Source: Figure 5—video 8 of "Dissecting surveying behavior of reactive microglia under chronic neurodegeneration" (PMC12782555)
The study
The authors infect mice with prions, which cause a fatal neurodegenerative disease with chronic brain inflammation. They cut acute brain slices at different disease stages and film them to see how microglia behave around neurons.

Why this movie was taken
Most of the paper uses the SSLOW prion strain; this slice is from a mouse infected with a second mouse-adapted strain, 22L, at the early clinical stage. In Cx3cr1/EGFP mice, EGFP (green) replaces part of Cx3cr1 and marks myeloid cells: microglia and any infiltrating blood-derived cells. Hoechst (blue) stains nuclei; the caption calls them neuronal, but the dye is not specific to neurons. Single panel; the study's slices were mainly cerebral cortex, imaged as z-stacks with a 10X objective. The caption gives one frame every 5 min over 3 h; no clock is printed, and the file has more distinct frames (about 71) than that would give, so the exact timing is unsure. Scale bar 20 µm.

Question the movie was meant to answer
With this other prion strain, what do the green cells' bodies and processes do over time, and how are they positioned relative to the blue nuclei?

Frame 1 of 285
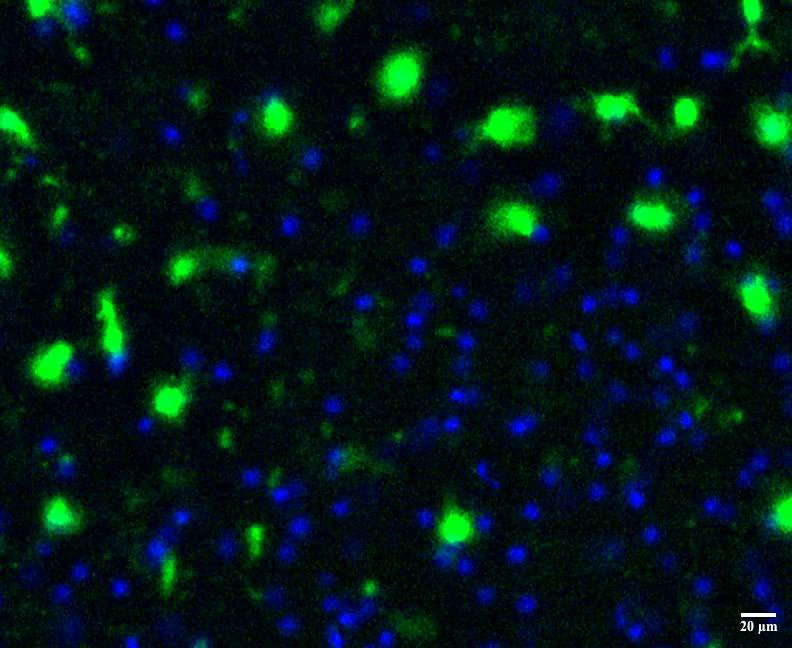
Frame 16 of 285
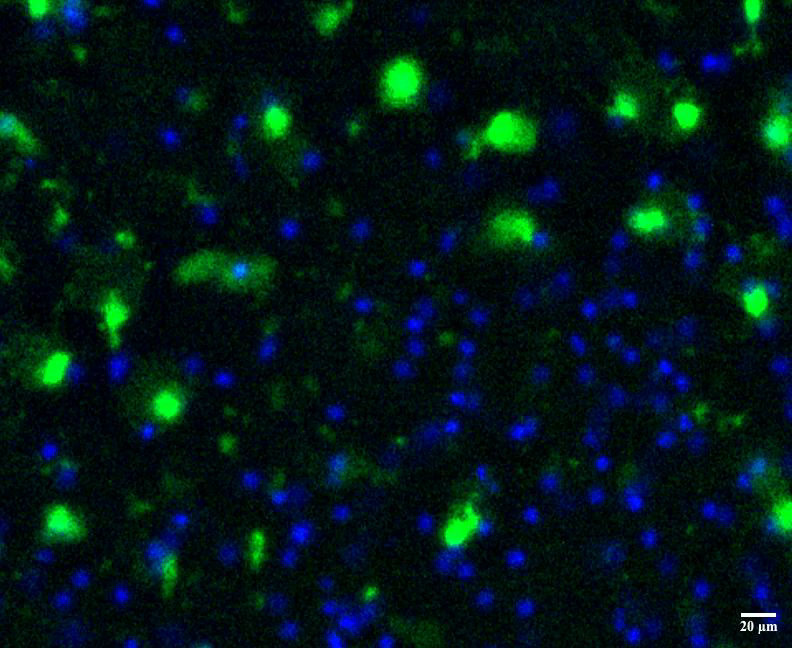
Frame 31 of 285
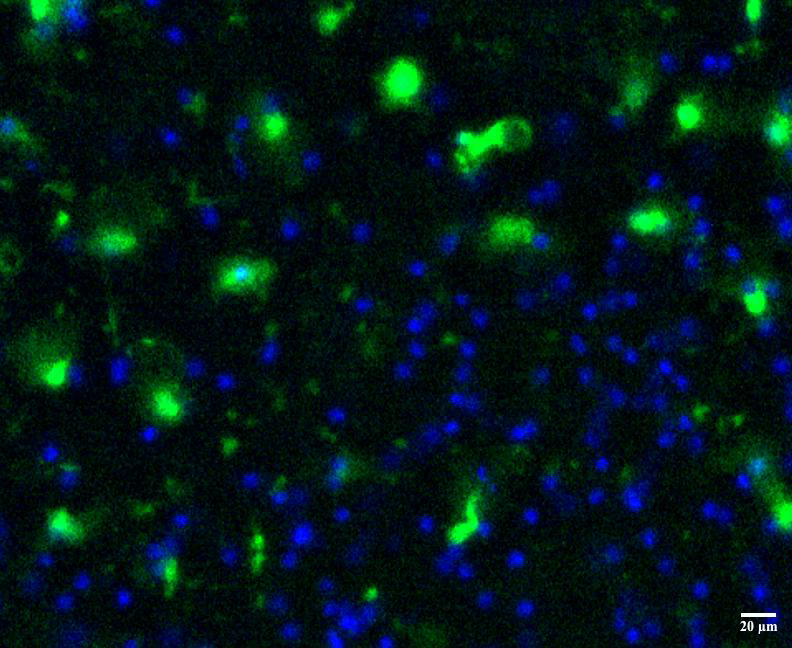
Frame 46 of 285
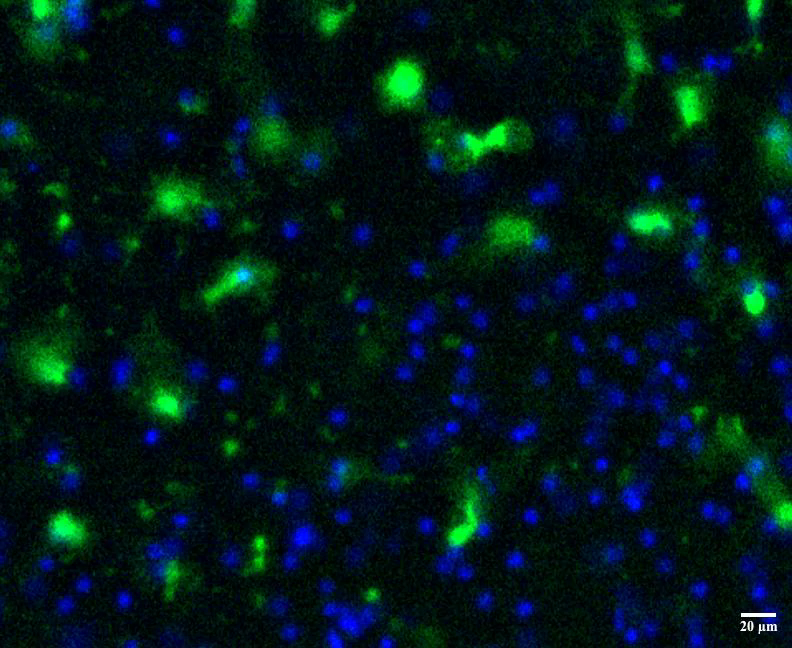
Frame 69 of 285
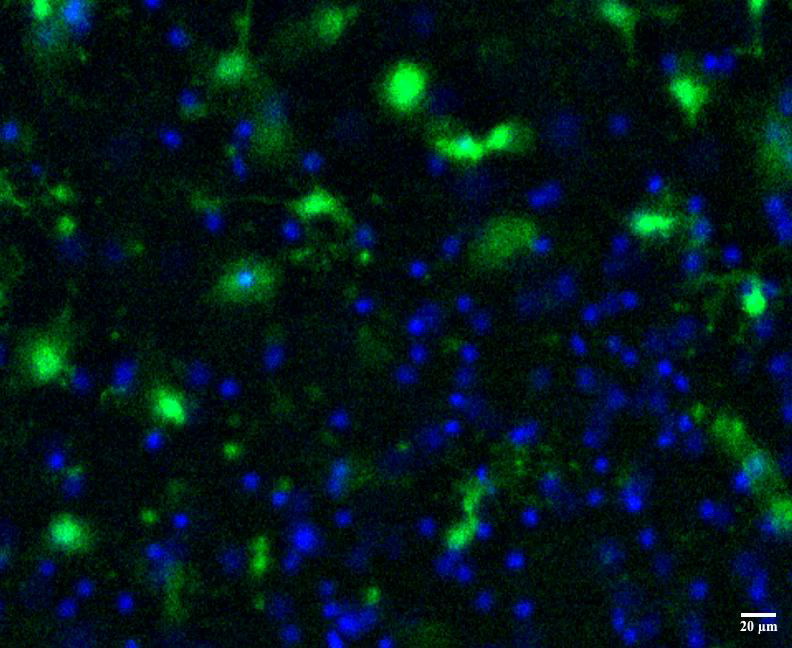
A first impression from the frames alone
A microglial edge stays docked to one nucleus while the rest of the cell spreads, splits and regathers. Frames: at frame 1 the brightest apex of this cell abuts a small stationary nucleus. The cell dims and spreads, and from about frame 136 appears as two diffuse patches. EGFP stays beside that same nucleus. At frames 231-263 a compact bright spot builds up at this contact, and by frames 271-279 it is the hub of a curved sheet and a process reaching downward. The notes list cells that moved onto nuclei and stayed, but miss this contact present from start to finish. Inference: this could be a long-lived satellite-like junction from which the cell reorganises, unlike the migrant's brief visits. Purinergic somatic junctions between microglia and neurons are known from other work, but the nucleus's identity is unknown here. It may simply be the microglia's own nucleus, or another cell may supply the late spot.

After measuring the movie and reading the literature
Microglial edge stays beside one nucleus throughout
In a brain slice from a prion-infected mouse, one immune cell kept an edge beside the same small nucleus for about three hours while its body spread, thinned and brightened again there; contacts that long are already described in the paper and are about as common here as chance overlap, and whether the two cells truly touch cannot be tested.

The test that mattered most went against the stronger idea: in this field, long-lasting one-sided contact is about as common at randomly shifted positions (13.9-17.5%) as at real nuclei (17 of 91, 18.7%). Whether these two cells touch in depth, whether the nucleus is neuronal, and whether P2Y12 is involved cannot be tested here.

The pixel pattern itself is real. The movie has 38 distinct images, fitting one every 5 min for 3 h. A bright, blurred, saturated cell starts with its lower right corner against a small round nucleus. In all 38 images green lies on the nucleus's left side, at the same bearing, and the opposite side is darker. The body dims and spreads, and from about frame 136 looks like two faintly bridged patches. A compact spot is visible at 166-196, dips, then grows from frame 219; by 264-279 it joins a curved sheet and a downward process. The dip coincides with a small loss of sharpness; the later growth does not.

The nucleus is probably not the cell's own, since its centre usually carries a tenth to two fifths of the surrounding green (up to 0.46), against 0.87-1.0 in four nuclei inside bright somata. Yet blue at the hub slightly exceeds the mirror point in nine of nine late images, which is unresolved. The lower-left patch may be a second cell: it vanishes in one interval.

The part that never leaves is a whole flank; the nucleus touches only its lower corner. A cell that simply stays put would look the same. What chance predicts less well is the late bright spot forming at that corner. Falling and re-brightening at a persistent contact occurred at 3 of 91 nuclei, this one included, against 12 of 1500 shifted positions, but the criteria were set after seeing this case and two others are too few.

The contact class is known. In two SSLOW movies I measured one contact each: one held its bearing, the other shifted and loosened. The paper reports cells in continuous contact with one neuronal soma throughout, shows one spreading while in contact in Figure 5b, and says 22L slices, citing this movie, behave alike. Its group also found envelopment in fixed 22L tissue, and reports more envelopment without P2Y12.

What remains new is one cell, re-condensing once beside an unlabelled nucleus. It needs 3D imaging, a neuronal marker and many cells before it means more.

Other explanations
1) Chance neighbour of a sessile cell, no docking: 0.5 (compatible with the best explanation, a stricter reading of it). For: shifted-map results and the long persistent flank. Against: late hub beside the nucleus, 3 of 91 against 0.8%.
2) Cell's own nucleus: 0.15. For: small (7.5 um FWHM, 10th percentile 7.4), partly cyan, core/ring up to 0.46, and no clear nucleus elsewhere in the body. Against: core/ring mostly 0.1-0.4 against 0.87-1.0 in green-filled somata, and the nucleus stays outside the hub.
3) Separated in z: 0.3, untestable. Diffuse body beside a sharp nucleus; 10X, 20 um slice.
4) A second cell: 0.25 for the lower-left patch, 0.1 for the hub. For: the patch vanishes in one interval as a new sheet appears. Against: faint bridge, gradual hub growth.
5) Focus: may explain part of the 204-211 dip (blue sharpness 9.68 to 9.20) but not the rise at 226-264, where sharpness is 9.19-9.35.
6) P2Y12 junction: below 0.05; no marker here, and the source cites more envelopment in P2Y12 knockouts.
Rivals 1-4 overlap, so these do not sum to 1.

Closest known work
Nearest: PMC12782555 (source, opened): contact with one neuron through the whole recording, with spreading in Figure 5b; left as new here is only one example of green re-condensing beside the nucleus. PMC11601909 (opened): partial envelopment of neurons in SSLOW, RML, 22L (mean 18.1%) and ME7; the passages read concern fixed tissue, so no time course. PMC13365027 (passages opened): mobile microglia in slices of aged mice, without more envelopment. PMC12157537 (preprint of the source; abstract in search only). Cserep et al. 2020: known only through citations in the source; process contacts on neuronal bodies, not a broad flank.

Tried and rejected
Docking preference: shifted-map tests negative; persistent green peaks 1-8 px from a nucleus 18% (n=40) against 15% of locations in 22L, 17% (n=47) against 20% in the normal slice. Re-brightening test: 3 of 91 against 12 of 1500, post hoc, not relied on. Hub blue as own-nucleus evidence: small excess in 9/9 images, inconclusive. Global registration was unstable early, so the nucleus was tracked directly. Repeats, drift and focus checked. Not possible: z-separation, neuronal identity, P2Y12. The spot beside a second nucleus at frames 166-189 has an ambiguous origin.

